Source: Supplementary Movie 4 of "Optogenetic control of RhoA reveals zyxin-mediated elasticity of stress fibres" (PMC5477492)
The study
The authors use light to recruit a RhoA-specific activator (the DH domain of the GEF LARG) to the plasma membrane in a chosen region of a living cell, and study how force generation and the cytoskeleton respond.

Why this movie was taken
It follows focal adhesions and the forces on the substrate together in one NIH 3T3 fibroblast, on a fibronectin-coated polyacrylamide gel (shear modulus 8.6 kPa) containing fluorescent beads. Top: mCherry-vinculin, a focal adhesion marker (greyscale). Bottom: the matching traction stress map, calculated from gel displacement; no colour scale is printed, but blue is presumably low and dark red high. The standard protocol is 15 min baseline, 15 min local activation with 405 nm light, then 15 min without it; a white box marks the activation region. Images every 20 s; printed clock (min:sec) runs 00:00 to 45:20. Scale bar 10 µm.

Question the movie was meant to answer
Do focal adhesions and traction stresses change when RhoA is activated locally and after the light is turned off, and if so, where in the cell?

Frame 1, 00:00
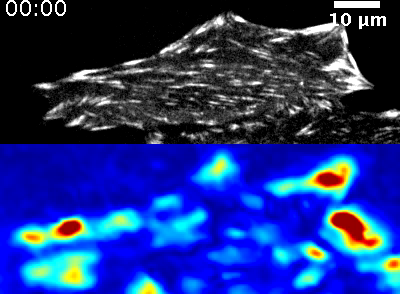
This fibroblast is in its resting contractile state, gripping the gel and pulling inward on it before any light is given. Integrins bind the fibronectin coating, and vinculin helps couple them, through talin, to actin stress fibres tensed by myosin II. RhoA normally sets that tension: through ROCK it raises myosin activity, and through formins such as mDia it promotes actin assembly. Recruiting LARG's DH domain to one patch of membrane should load RhoA with GTP there, testing whether added contractility strengthens adhesions, and whether the effect stays local.

The cell is already polarised along its long axis. Elongated vinculin plaques run mostly parallel to that axis, presumably marking the ends of stress fibres not labelled here. The largest plaques gather at the tips and corners, and the strongest tractions lie under them at the two ends, as expected if the ends pull against each other. The inwardly curved edges between corners also suggest tension. Many slender adhesions under the cell body carry little net traction, probably because forces there partly balance, so vinculin alone does not predict force. Adhesions and traction at the lower right seem to belong partly to a neighbour. No activation box is present, so this is baseline.

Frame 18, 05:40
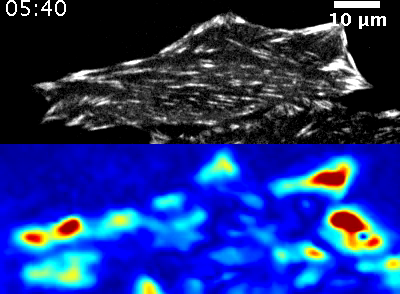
The fibroblast holds a near-steady tension through this stretch of baseline: its outline, its main vinculin plaques and the strong tractions at its two ends all persist. Stable plaques need not be static. In photobleaching work on other cells, part of the vinculin exchanges while the adhesion stays in place and about 40% remains bound for over half an hour (PMC6639384). Myosin II continually renews the tension, presumably sustained here by resting RhoA activity.

Small local adjustments continue. Traction rises modestly at the extreme left tip, while the upper right corner fluctuates without a lasting trend. Along the lower right margin, short adhesions rearrange into a clearer fan, suggesting local turnover. Plaques in the right half creep toward the cell middle by about a quarter of a micrometre, probably carried by resting contractility.

The one abrupt change is a tiny low-stress hole inside the right-tip hotspot. It appears at 03:00 and then switches fully on and off between successive time points, last at 05:40. Adhesions are unlikely to detach and regrip within 20 s while vinculin stays strong, so a local bead-tracking error is the better reading. With no activation box yet, these variations set the background for judging any RhoA response.

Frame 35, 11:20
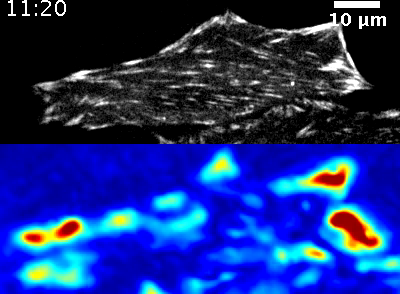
The fibroblast is still holding its resting tension, with force balanced between its ends and the main vinculin plaques and outline almost unchanged. The low-stress hole at the right tip is gone after 05:40, apart from a shallow single-time-point dip at 07:00, while vinculin there shows no matching loss and regrowth. This strengthens the case for a displacement-tracking error over adhesion slip.

Within this steady state, the lower left corner shifts its load: its traction peak moves from the inner adhesions toward the outer ones, mainly between about 08:40 and 10:00, as the vinculin streaks there become shorter and more broken. Probably some adhesions are disassembling and their stress fibres now pull on neighbouring anchors. A weak patch under the upper edge, left of the cell middle, also climbs slightly without any stimulus.

Below the cell, a vinculin cluster that probably belongs to the neighbour thins and slides inward, and the traction beneath it falls, consistent with a weakening anchor. Vinculin looks slightly dimmer overall, possibly from bleaching. There is still no activation box, so this remodelling belongs to the baseline.

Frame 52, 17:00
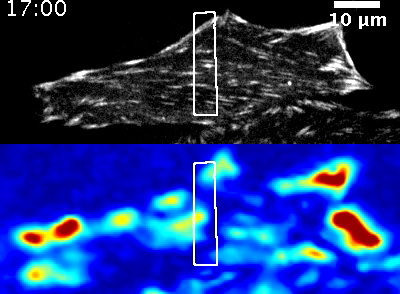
The fibroblast begins to contract more strongly in its middle within about a minute of local activation. The box first appears at 15:20. Until then mid-body traction is steady, except for a slow climb in the patch under the upper edge left of the strip, whose early rise therefore cannot all be a light response. By 16:00–16:20 traction starts up on both sides of the box almost together, and by 17:00 both flanks have gained a similar average amount, with the sharper peak toward the left end. Much of the box interior stays low. This flanking pattern fits actomyosin shortening within the lit strip and pulling along stress fibres on adhesions beyond it, with opposing forces partly cancelling inside. Probably membrane-recruited DH domain loads RhoA with GTP, and ROCK then raises myosin activity; none of these steps is labelled.

Vinculin plaques beside the box show no clear growth, but on both sides they start to shift slightly toward the strip, by roughly 0.1 µm. Existing adhesions thus seem to take the extra load first and to be drawn inward with the gel or along it.

The top-corner traction fell before activation, so it is not a response. Saturated colours could hide a rise at the ends, so a distant effect remains unproven.

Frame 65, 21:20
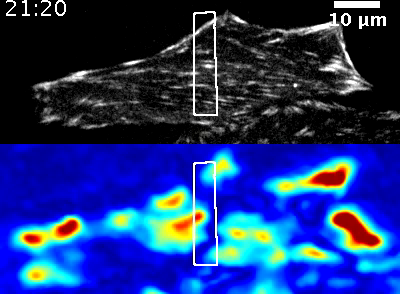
The fibroblast keeps building contractile force around the lit strip, with no plateau yet after six minutes of light. Traction climbs steadily in both flanks over the same minutes, reaching higher peaks on the left and a broader, weaker field on the right. A low-stress band persists through the box between them.

Vinculin plaques now report the direction of pull. Those beside the strip on the left have moved about 0.25 µm toward it, and those on the right about 0.6 µm toward it, several times faster than the slow creep seen before light. Both sides are therefore drawn inward, as expected if the strip shortens; whether plaques ride on deforming gel or also slide over it cannot be told here. Between the plaques, diffuse vinculin signal begins to rise inside the strip while it falls in both flanks. Contraction is probably gathering cytoplasm or actin-bound material into the strip and thinning the flanks. Such gradual changes fit continuing myosin activation and actin assembly downstream of RhoA.

The gain stays concentrated near the box. Further toward the left end, the next patch along the upper edge weakens, the inner left hotspot and the upper lobe of the right-tip hotspot shrink slightly, and the top corner recovers modestly, so the whole cell is not simply pulling harder. Plaques near the box show no clear enlargement, so force is rising much more than adhesion size.

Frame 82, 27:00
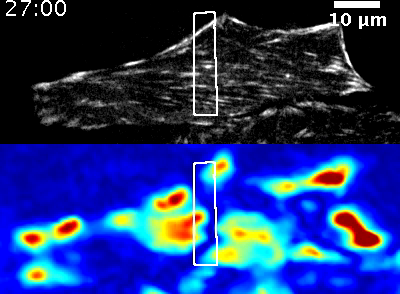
The fibroblast extends its contraction around the lit strip, and its flanks respond unevenly. The larger left-flank patch gains until about 26:00 and then nearly levels off, although its peak flickers. The upper left-flank patch climbs steadily throughout, with no sign of a plateau. On the right, traction spreads into a broader moderate field. The top corner beside the box strengthens by 25:40, and the upper edge between the two corners begins to carry more load by 27:00, probably as fibres ending there are pulled. The low-stress band between the flanks persists. Where gain slows, RhoA-driven myosin activity is probably nearing a balance with inactivation and with the resistance of gel and adhesions.

The strip keeps drawing its surroundings in. Plaques beside it have moved about 0.3 µm on the left and 0.8 µm on the right, but now slowly. The upper edge bows inward at the strip, and the dark gap along the lower right margin, between the cell and its neighbour, lengthens toward it. Diffuse vinculin signal in the strip keeps rising while both flanks dim, consistent with material gathering in the contracting zone.

Farther away, the inner left-end hotspot and the upper lobe of the right-tip hotspot keep weakening, so distant anchors may be partly unloaded as the middle takes the tension. The plaques still show no clear growth, so existing adhesions apparently carry the added force without visible enlargement.

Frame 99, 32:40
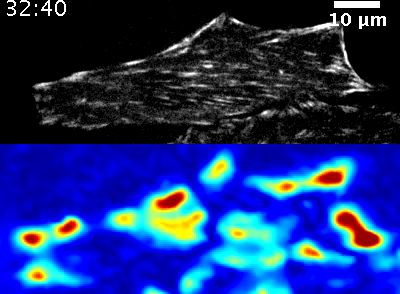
The fibroblast contracts harder until the light ends, then begins to relax where it had responded. The upper left-flank patch and the upper edge between the two corners gain strongly up to 30:00, while the lower left flank and right flank add only a little. The box is gone by 30:20. Traction in both flanks barely changes until about 31:00, then falls quickly; by 32:40 the lower left patch has lost about half its gain and the right flank over a third. In a sister recording of the activator in another cell, most of its recruited signal faded within about a minute of the light ending. Release of the DH domain is therefore probably quick, and most of the later fall would reflect GTP hydrolysis on RhoA and myosin dephosphorylation as ROCK activity drops.

Relaxation is uneven: the upper left-flank patch, beneath the vinculin-rich edge, stays largely saturated while the body patches fade. A prominent edge bundle may hold tension longer, or saturation may hide a decline. The upper lobe of the right-tip hotspot, which shrank under light, stops shrinking.

Vinculin plaques beside the strip, drawn inward by about 0.5 µm on the left and 0.9 µm on the right at 30:40, start to move back outward, and the diffuse vinculin signal in the strip begins to fall. The plaques themselves persist. The fibroblast probably unloads existing adhesions by lowering fibre tension rather than by dismantling them; in U2OS cells too, mature adhesions survive large cuts in tension (PMC3726642).

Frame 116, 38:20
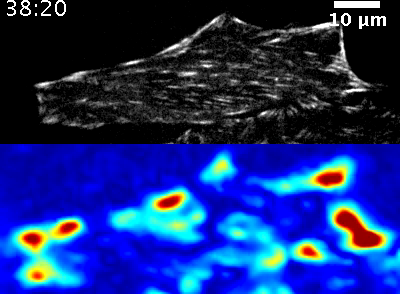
The fibroblast continues to lose the force it gained around the lit strip, fastest at first and then more slowly. In the lower left-flank patch most of the decline comes by about 36:20, and only weak traction remains by 38:20. Its neighbour toward the left end, the right-flank body field and the upper edge between the two corners also fade. This slowing decline fits RhoA-GTP returning toward its resting level, with myosin activity settling after it.

The upper left-flank patch behaves differently: it sheds only about a third of its gain, by about 36:00, and then holds. Its peak splits between 33:40 and 35:40 and rejoins by 37:20, but its overall load does not rebound, so the edge bundle probably keeps tension under resting RhoA activity.

The mechanical recoil is lopsided. Plaques on the left return nearly to their pre-light positions, as an elastic system would, while those on the right recover only about a third of their inward shift. Probably the right side yielded, through sliding adhesions, rebuilt fibres or its slow inward creep. Diffuse vinculin in the strip falls back to its pre-light level, consistent with gathered material dispersing.

The upper lobe of the right-tip hotspot regains part of the traction it lost under light, and the separate hotspot near the lower right margin starts to strengthen. Mid-body plaques largely persist as the load falls, further evidence that the cell lowers fibre tension without dismantling its anchors.

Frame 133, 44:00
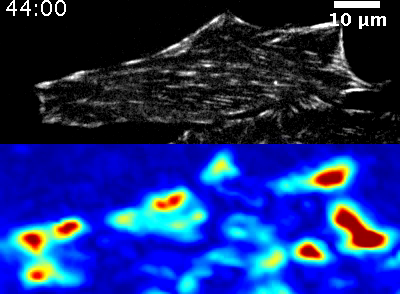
The fibroblast has largely settled into a new low-tension state around the former strip: most of the force gained under light was gone by 38:20, and the lower left-flank patch now stays weak with little further change. The right-flank body field and the upper edge between the two corners lose only a little more traction. This fits RhoA activity and myosin tension having returned close to resting balance, although neither is labelled.

The upper left-flank patch keeps its average load through 44:00, still well above its level before light, while its peak splits by 44:00. Its neighbour toward the left end edges up slightly. The peak split and rejoined before, so the load is probably shifting within the edge bundle, and a tracking error is also possible; its vinculin plaques remain in place.

The periphery is more active than the middle. Near the lower right margin, a separate hotspot strengthens to saturation as vinculin streaks in the nearby fan become longer and clearer. At the right tip a thin vinculin-bearing process reaches outward beyond the old tip, while the outer lobe of the hotspot there strengthens. Both are probably local adhesion remodelling far from the lit strip. The mid-body plaques persist, so the cell keeps its anchors and polarity.

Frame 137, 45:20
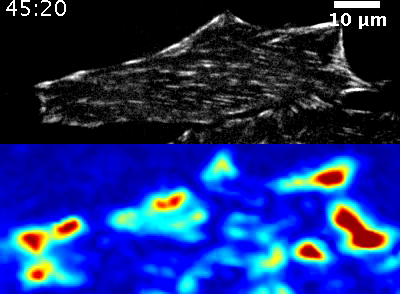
The fibroblast ends the recording in its relaxed state, with no clear directional change in traction over these last 80 seconds. The former flank patches stay weak to moderate, and the end hotspots still carry the strongest load. The upper left-flank patch briefly joins at 45:00 and splits again by 45:20, while the lower left corner dips at 44:20 and recovers by 44:40. Reversals this quick fit measurement noise or brief load shifts better than a continuing loss of tension.

Across the movie, traction rose mainly beside the lit strip and largely fell after the light ended. Vinculin plaques persisted without clear growth, but they were not fixed: those on both sides were pulled toward the strip, then moved back fully on the left and only partly on the right. Diffuse vinculin signal rose in the strip and fell again with the force. This fits a local, largely reversible rise in RhoA-driven myosin tension acting through existing anchors. Light-driven RhoA activation in MDCK cells likewise raised contractility without systematic change in adhesion size or distribution (PMC5309899). Subtle changes in adhesion composition, or force changes at the saturated ends, could still have gone unseen.

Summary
The fibroblast holds tension between adhesions at its ends. Myosin II pulls on actin stress fibres, which vinculin-containing plaques connect to the fibronectin. RhoA is known to raise that tension through ROCK and formins; here only vinculin and traction are seen.

Until 15:00 the cell keeps a near-steady balance while adhesions at its lower left corner remodel and right-half plaques creep slowly inward. The activation box is shown from 15:20 to 30:00. Within about a minute traction starts to rise on both sides of the strip, together, with higher peaks on the left. It keeps building, unevenly, to about 30:00, around a persistent low-stress band. Meanwhile plaques on both sides move toward the strip, as expected if it shortens. Flank traction starts to fall about a minute after the light ends, and most of the gain is lost by 38:20. Left-side plaques return; right-side plaques recover about a third. By 45:20 the body is near baseline, but the upper left-flank patch is still well above it.

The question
The movie answers much of it. For traction the answer is yes: stress rises mainly in the mid-body flanking the lit strip, and later along the upper edge between the two corners (compare 11:20 with 30:00). It mostly falls after the light ends (38:20, 45:20), incompletely at the upper left edge. Farther off, the upper lobe of the right-tip hotspot shrinks during the light and partly recovers afterwards, so distant anchors may be slightly unloaded; saturation limits this reading.

For adhesions, the plaques show no clear growth or loss linked to the light, in line with optogenetic contraction of MDCK cells (PMC5309899). Their positions do respond: they converge on the strip by about 0.5 µm on the left and 0.9 µm on the right by 30:40. General dimming, possibly bleaching, could hide small changes in plaque brightness, and this is one cell without an unactivated control.

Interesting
1. Plaques and the cell edge are drawn toward the strip and recoil unequally. The left plaques return fully and the right ones only partly. The upper edge moves in by almost 1 µm; at the strip it stays in, and elsewhere it largely returns. The left side behaves elastically, while the right may have yielded through sliding adhesions or rebuilt fibres. Confident in the movement, unsure of the cause. Test: track plaques against beads and labelled actin, in normal and zyxin-null cells.

2. Diffuse vinculin signal between plaques rises slowly in the strip during light, falls in both flanks, and returns to its starting level in the strip by about 38:00. Contraction may gather cytoplasm or actin-bound vinculin there. In sister recordings of other cells, myosin light chain also gathers in the strip, whereas the recruited activator appears and leaves much faster, so leaked activator signal is unlikely. Confident in the change; a direct effect of the light on the fluorophore is not excluded. Test: add an inert cytoplasmic marker and a mock-activated control.

3. The upper left-flank patch keeps about two thirds of its gain 15 minutes after light, though it was already climbing slowly before activation. The edge bundle may have been lastingly reinforced by new actin or crosslinks, or the light may have added to an existing trend. Its persistence is clear, its cause uncertain. Test: record longer baselines, use an unsaturated scale, and inhibit mDia or myosin afterwards.

